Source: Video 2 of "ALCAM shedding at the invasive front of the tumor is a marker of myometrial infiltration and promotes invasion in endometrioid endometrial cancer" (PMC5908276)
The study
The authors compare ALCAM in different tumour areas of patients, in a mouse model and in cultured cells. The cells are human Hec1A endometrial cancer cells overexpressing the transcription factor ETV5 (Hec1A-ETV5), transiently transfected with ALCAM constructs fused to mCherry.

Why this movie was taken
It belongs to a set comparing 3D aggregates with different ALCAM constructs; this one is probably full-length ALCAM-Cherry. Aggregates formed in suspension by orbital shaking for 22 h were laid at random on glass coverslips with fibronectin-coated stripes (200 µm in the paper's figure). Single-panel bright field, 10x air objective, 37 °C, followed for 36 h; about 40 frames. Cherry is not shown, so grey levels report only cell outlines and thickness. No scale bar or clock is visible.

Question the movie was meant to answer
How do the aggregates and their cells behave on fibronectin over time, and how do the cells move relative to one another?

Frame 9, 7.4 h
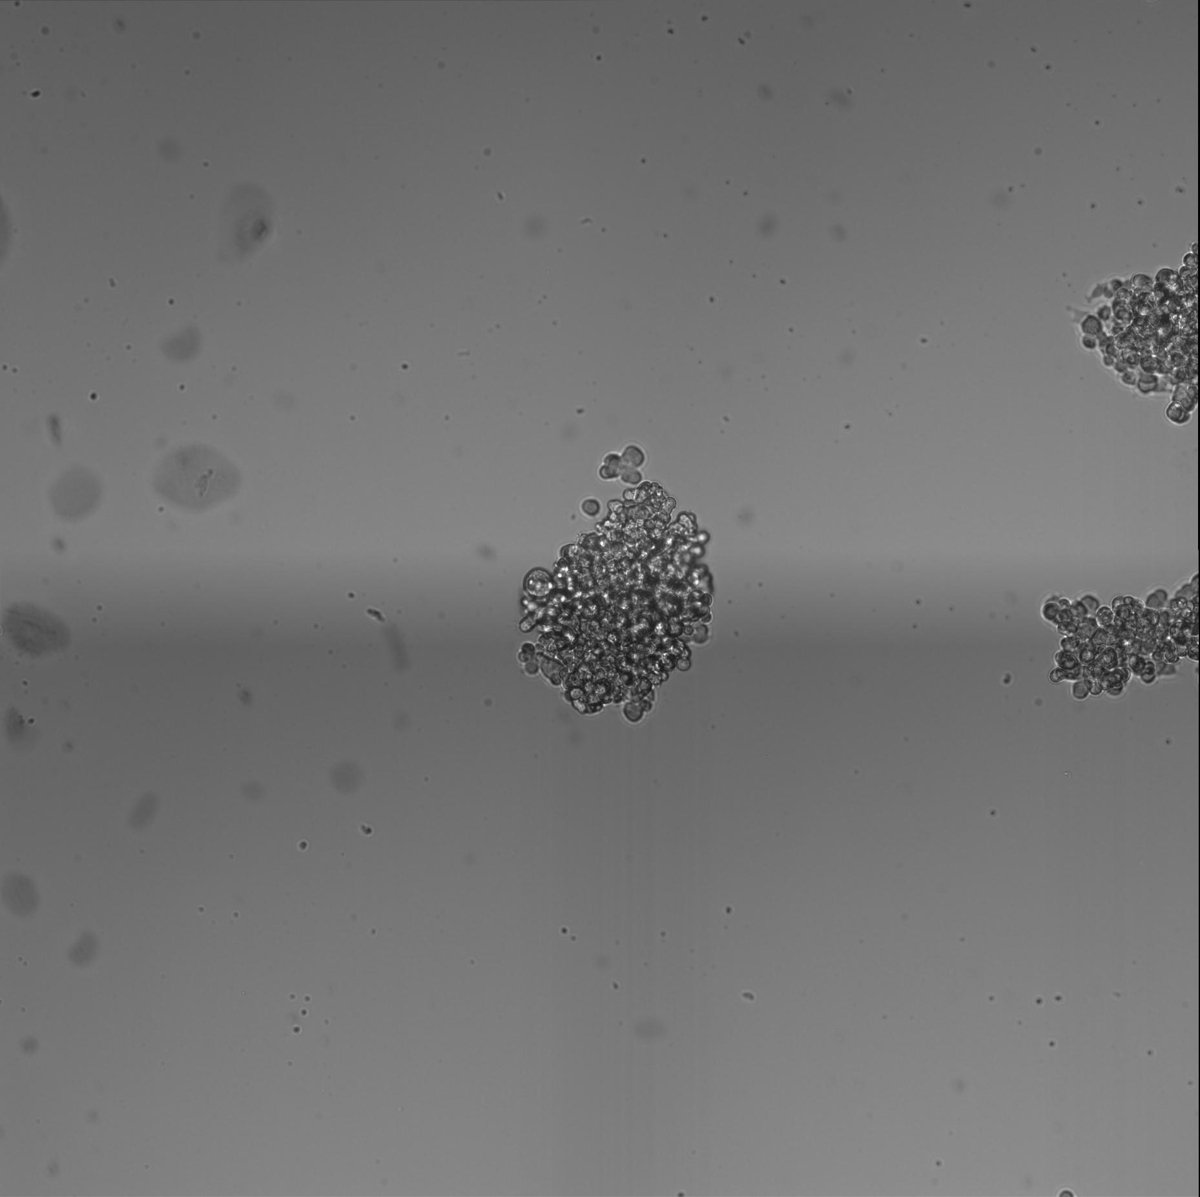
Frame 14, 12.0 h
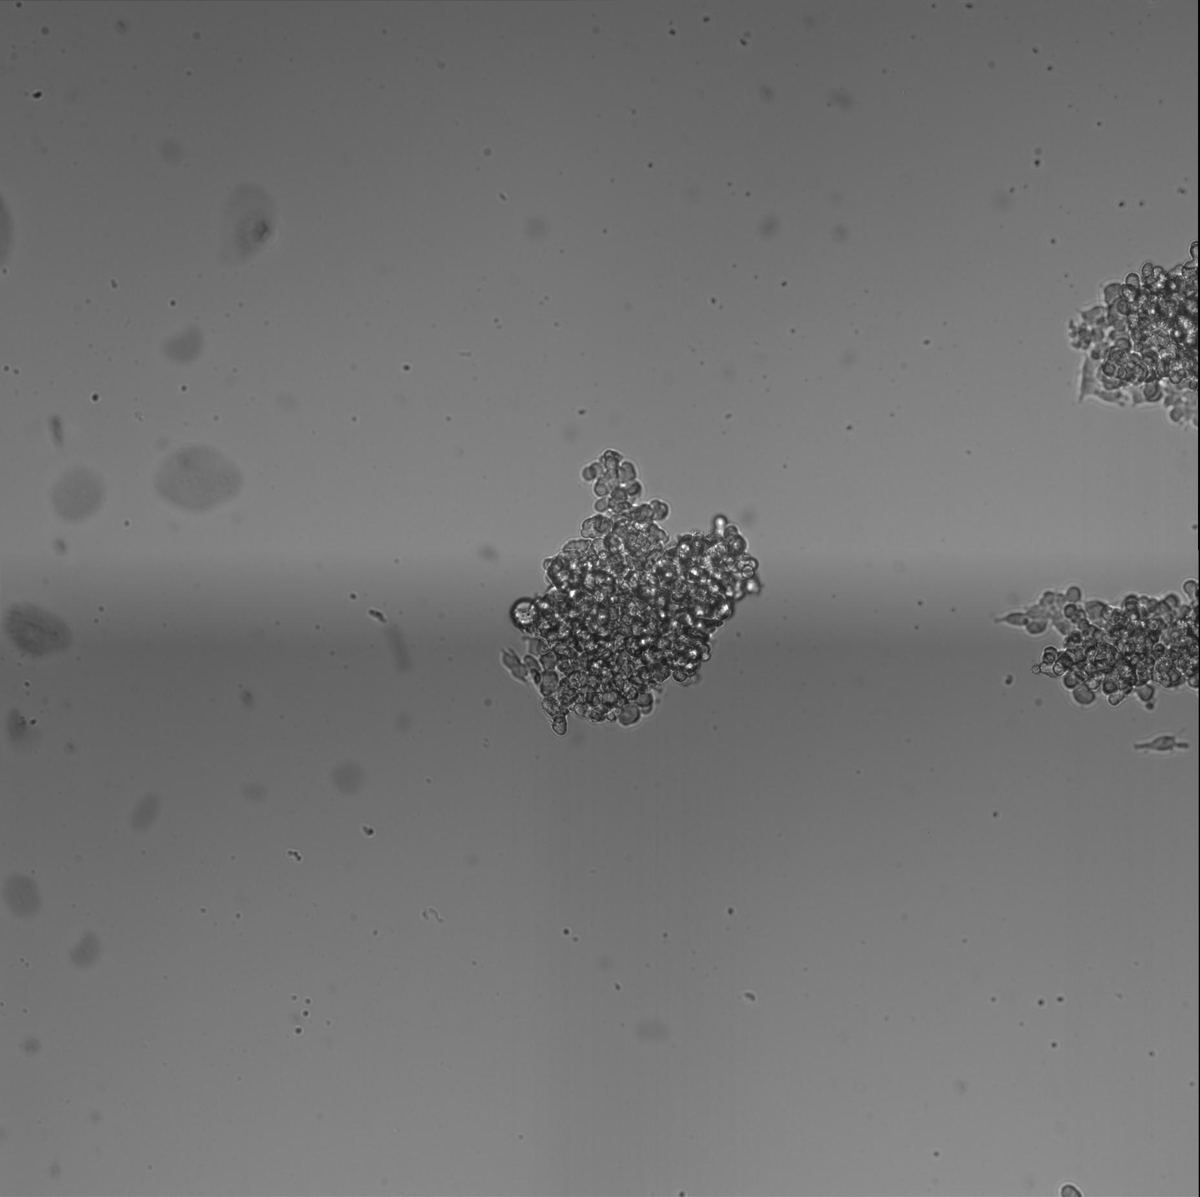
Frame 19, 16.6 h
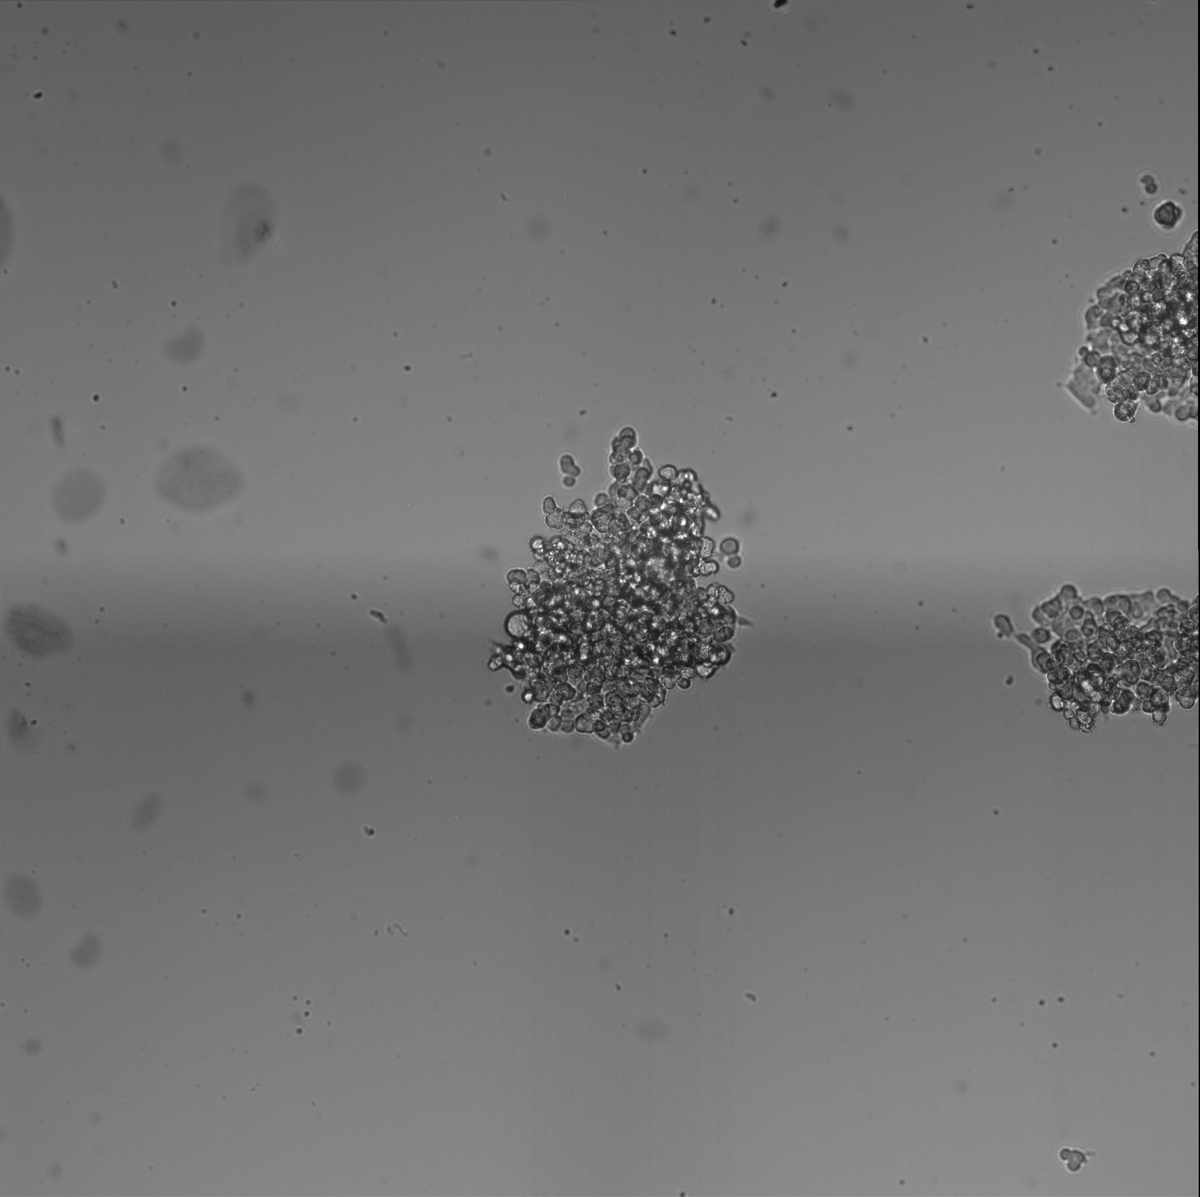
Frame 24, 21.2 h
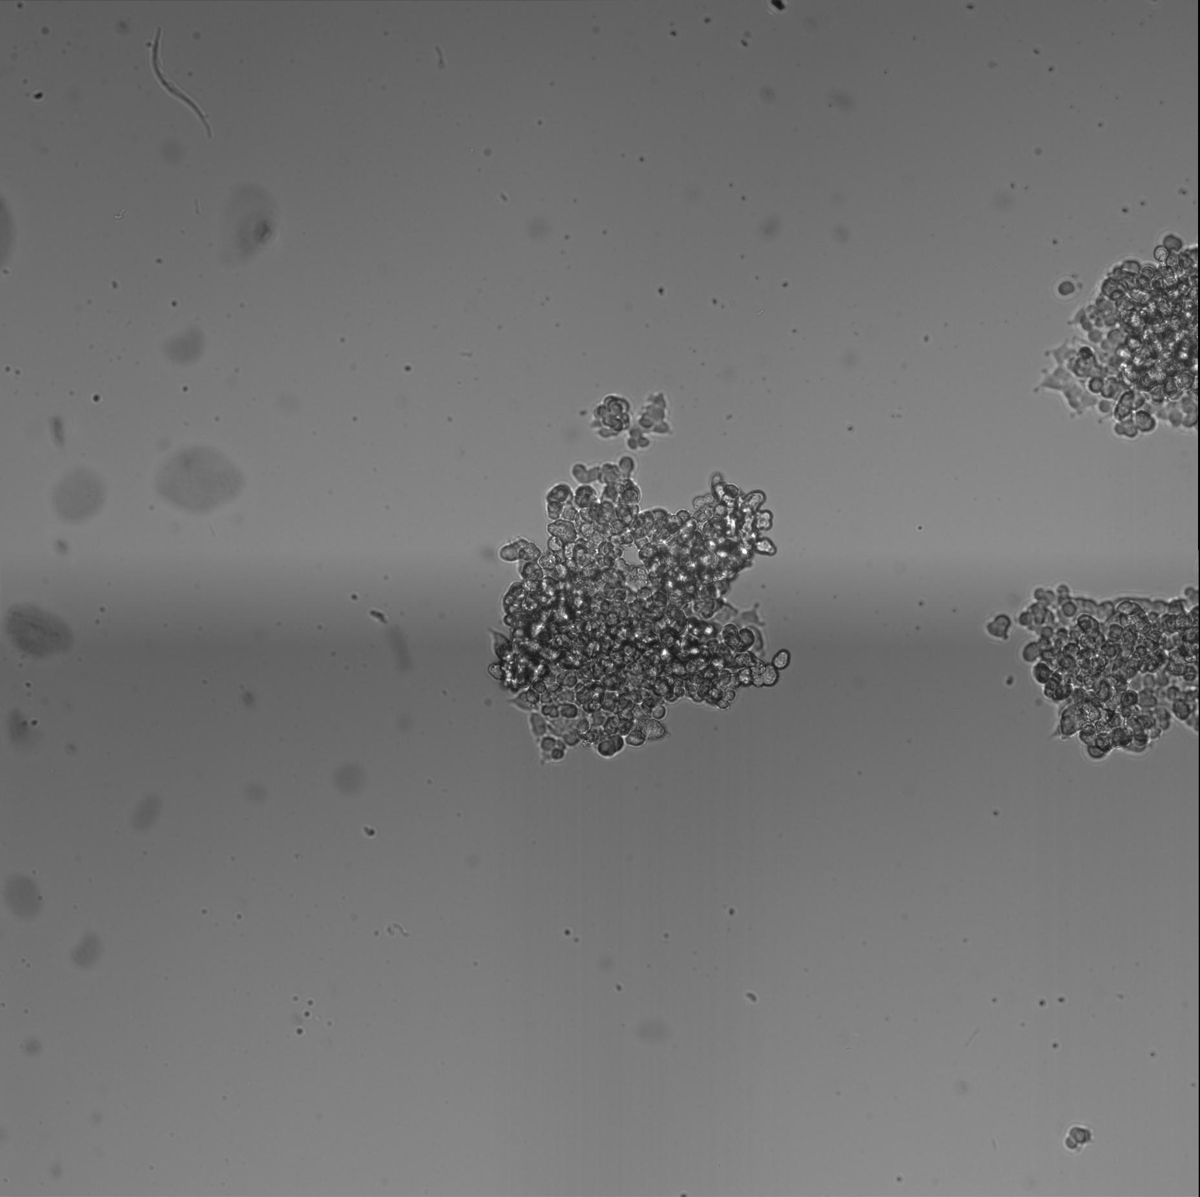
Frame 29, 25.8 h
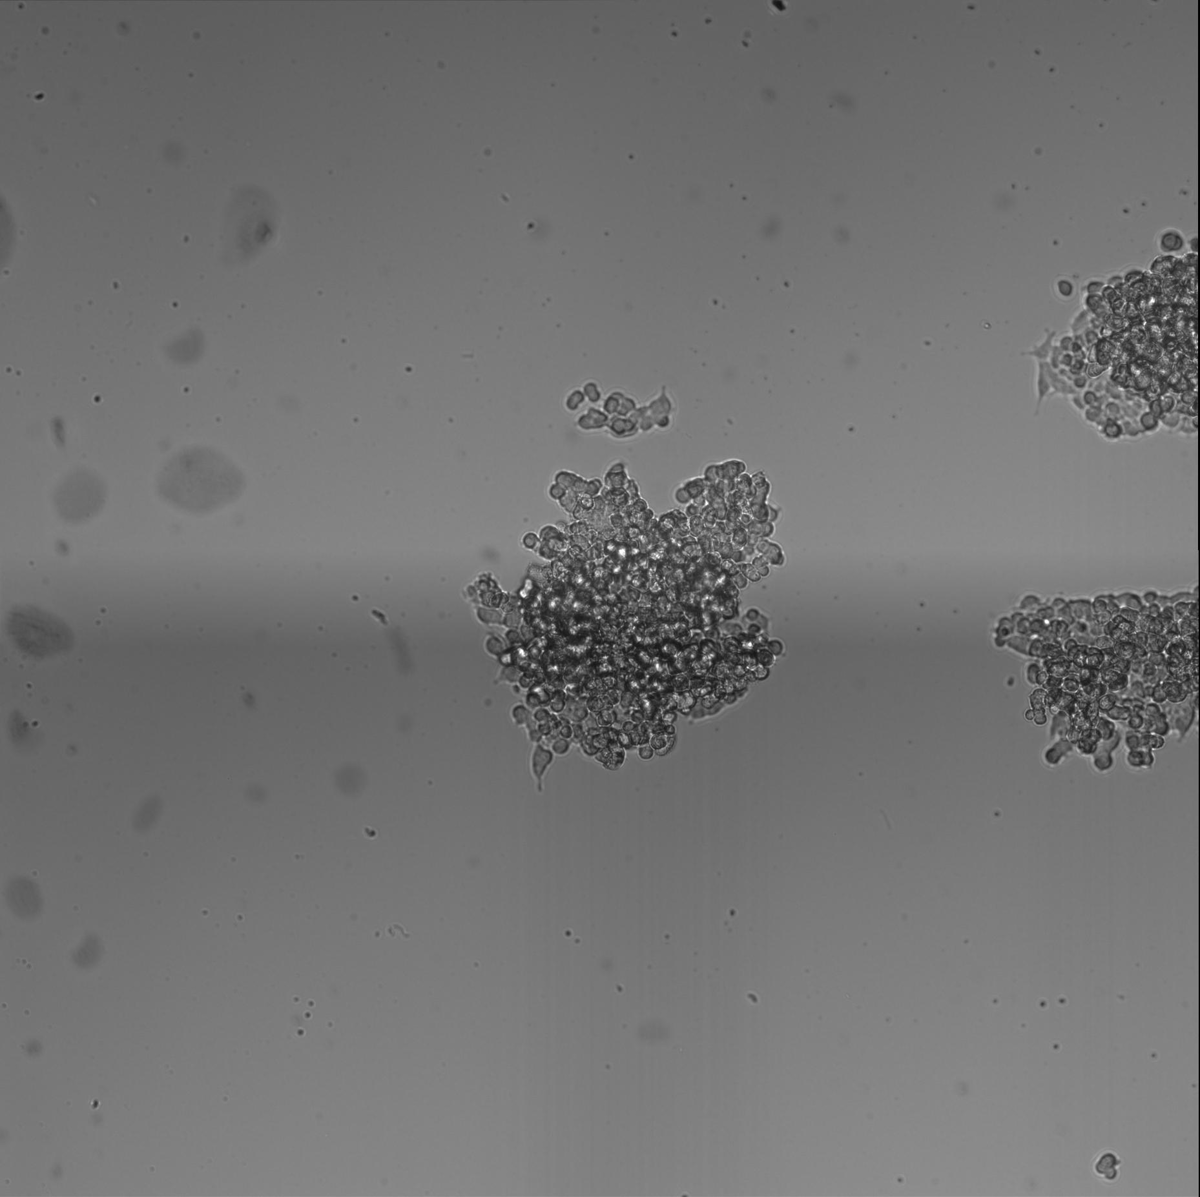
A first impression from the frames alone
Cohesive columns of round cells seem to probe across the gap, and cells flatten or detach when they reach the far stripe. Seen in frames: the small pointed group that leaves at 4.6 h stops close to the level that later forms the straight lower limit of the patch. A second column reaches the same level by about 19-21 h, breaks and becomes the patch. At 33.2 h a single pointed cell appears at that level too, and its neighbours flatten there by 36 h, while cells in between stay mostly round. Inference: the far stripe captures the first cell to touch it, and its traction then breaks the weak column. The 4.6 h event would then be a first, failed capture and not simply an abortive migration. Bridging a poorly adhesive gap by cell-cell adhesion would be a collective way of crossing ground that single cells grip badly.

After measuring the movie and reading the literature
Cell clumps bridge gaps between adhesive stripes
In one movie, columns of mostly rounded cancer cells reached across a poorly sticky gap three times and twice left cells that stayed and spread on the next sticky stripe, but control cells did the same faster and lone cells also entered or crossed the gap along what look like thin sticky tracks.

Two tests went against the reader's explanation. Detachments were as frequent in the gap as at the far stripe (3 and 3), and single cells do cross gaps in the control movie. The test of force, whether spread cells pull the neck apart, cannot be run on these images.

The events themselves are real. In the presumed full-length ALCAM movie a small group leaves at 4.6 h with its tip slightly inside the level where the far stripe seems to begin. It rounds, drops back and is met by the growing column. The column tip lingers at that level for 7.4 h, advances, and separates by 20.3 h, leaving a patch that slowly flattens with a straight lower border. A second lobe lingers for 6.5 h; a single cell is free at 33.2 h and neighbours flatten beside it, with a chain of round cells behind. Thus 2 of 3 arrivals stayed and spread, while 0 of 3 mid-gap groups did. Six events are too few to exclude chance.

The simplest reading is that the adhesive stripe retains cells that get onto it, and that the neck then gives way. Retention fits what is seen. Capture at first touch does not, because tips lingered and the first group failed. The cause of the break is untested.

The sister movies change the meaning. In the control field two columns cross, spread and break within about ten frames, led by cells already spread in mid-gap. In the tail-less field one clear spindle-led group does so; its other bridges began close to the next stripe. ALCAM overexpression is therefore not required. In the control, lone spindle cells follow fixed vertical lines, about 98 px apart in one of four bands measured. The main movie has hints of such tracks: a spindle cell stands outside the stripe at one position in most late frames, and the first group, column and patch spindle lie near x 625. The right-hand chain follows no observed track. The gap is probably not uniformly non-adhesive.

The paper's Figure 4 shows control columns and line-following cells without discussing them in the passages read. Strand rupture and bridging of non-adhesive ground are known. What remains is a modest combination: lingering, crossing and leaving a satellite, twice in one movie.

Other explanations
1) Narrow orthogonal adhesive tracks (pattern imperfections or scratches) guide crossing. For: control spindle cells travel on fixed vertical lines, about 98 px apart in the clearest band (autocorrelation 0.36); in the main movie a spindle cell stands outside the stripe at x 540, and the first group, the column and the patch's spindle lie near x 625. Against: regular spacing was clear in only 1 of 4 gap bands; the right-hand chain at x 700-750 is on no observed track; the main-movie match rests on 3 positions. 0.6 as contributor, 0.2 as full cause.
2) Cell-cell adhesion alone suspends the bridge, as the reader proposed. For: cohesive round gap cells. Against: lone cells cross in the control, which has the lowest ALCAM and crosses fastest; bridge height unseen. 0.2.
3) Random shedding, with settled cells later sorted by adhesion. For: 3 of 6 detachments in the gap. Against: columns are followed to the edge, and shed groups appear retaken locally. With 6 events the difference in fate (2 of 3 against 0 of 3) could be chance. 0.15.
4) Drift or mask artefact. Excluded: movements far exceed drift.

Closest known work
Nearest: PMC12410839 (passages opened): cancer cells rupturing singly or in groups from an invading strand in microchannels; in its model strong cell-cell adhesion gives fewer, larger ruptures. Same: strand rupture. Differs: no poorly adhesive gap, no far stripe, no 3D aggregate.
PMC4824460 (passages opened): model of epithelial bridges between stripes and cells extending over non-adhesive areas. Differs: flat monolayers, no break-off.
PMC8918985 (passages opened): non-sticky cells bridging leaders and far followers in keratocyte sheets. Differs: no rupture at a second stripe.
PMC7357833 (passages opened): single cells avoid or bridge small fibronectin gaps. Differs: micron scale, single cells.
PMC4309897 (abstract opening only): epithelial closure over non-adherent gaps. PMC5691206 (abstract opening only): aggregate spreading on adhesive substrates.
Left as new: only the combination, a 3D aggregate's column lingering at a second stripe, crossing, and leaving a satellite (2 lasting cases in one movie).

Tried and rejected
Mask tracking of detached objects merged the patch with the main body in several frames, so break times and retaking were read by eye. The top-edge measure for the cytoless movie returned a constant 200 (unusable). Phase-correlation drift in the Cherry movie failed late (about -200 px) and was not used. Track spacing was clear in only one of four gap bands. No micron calibration (no scale bar). Recoil at rupture is unresolvable at 55 min per frame. The reader's condition 'columns detach equally often in mid-gap' was met in number (3 and 3), and 'single cells cross as readily as columns' was met in kind in the control, though rates were not counted.

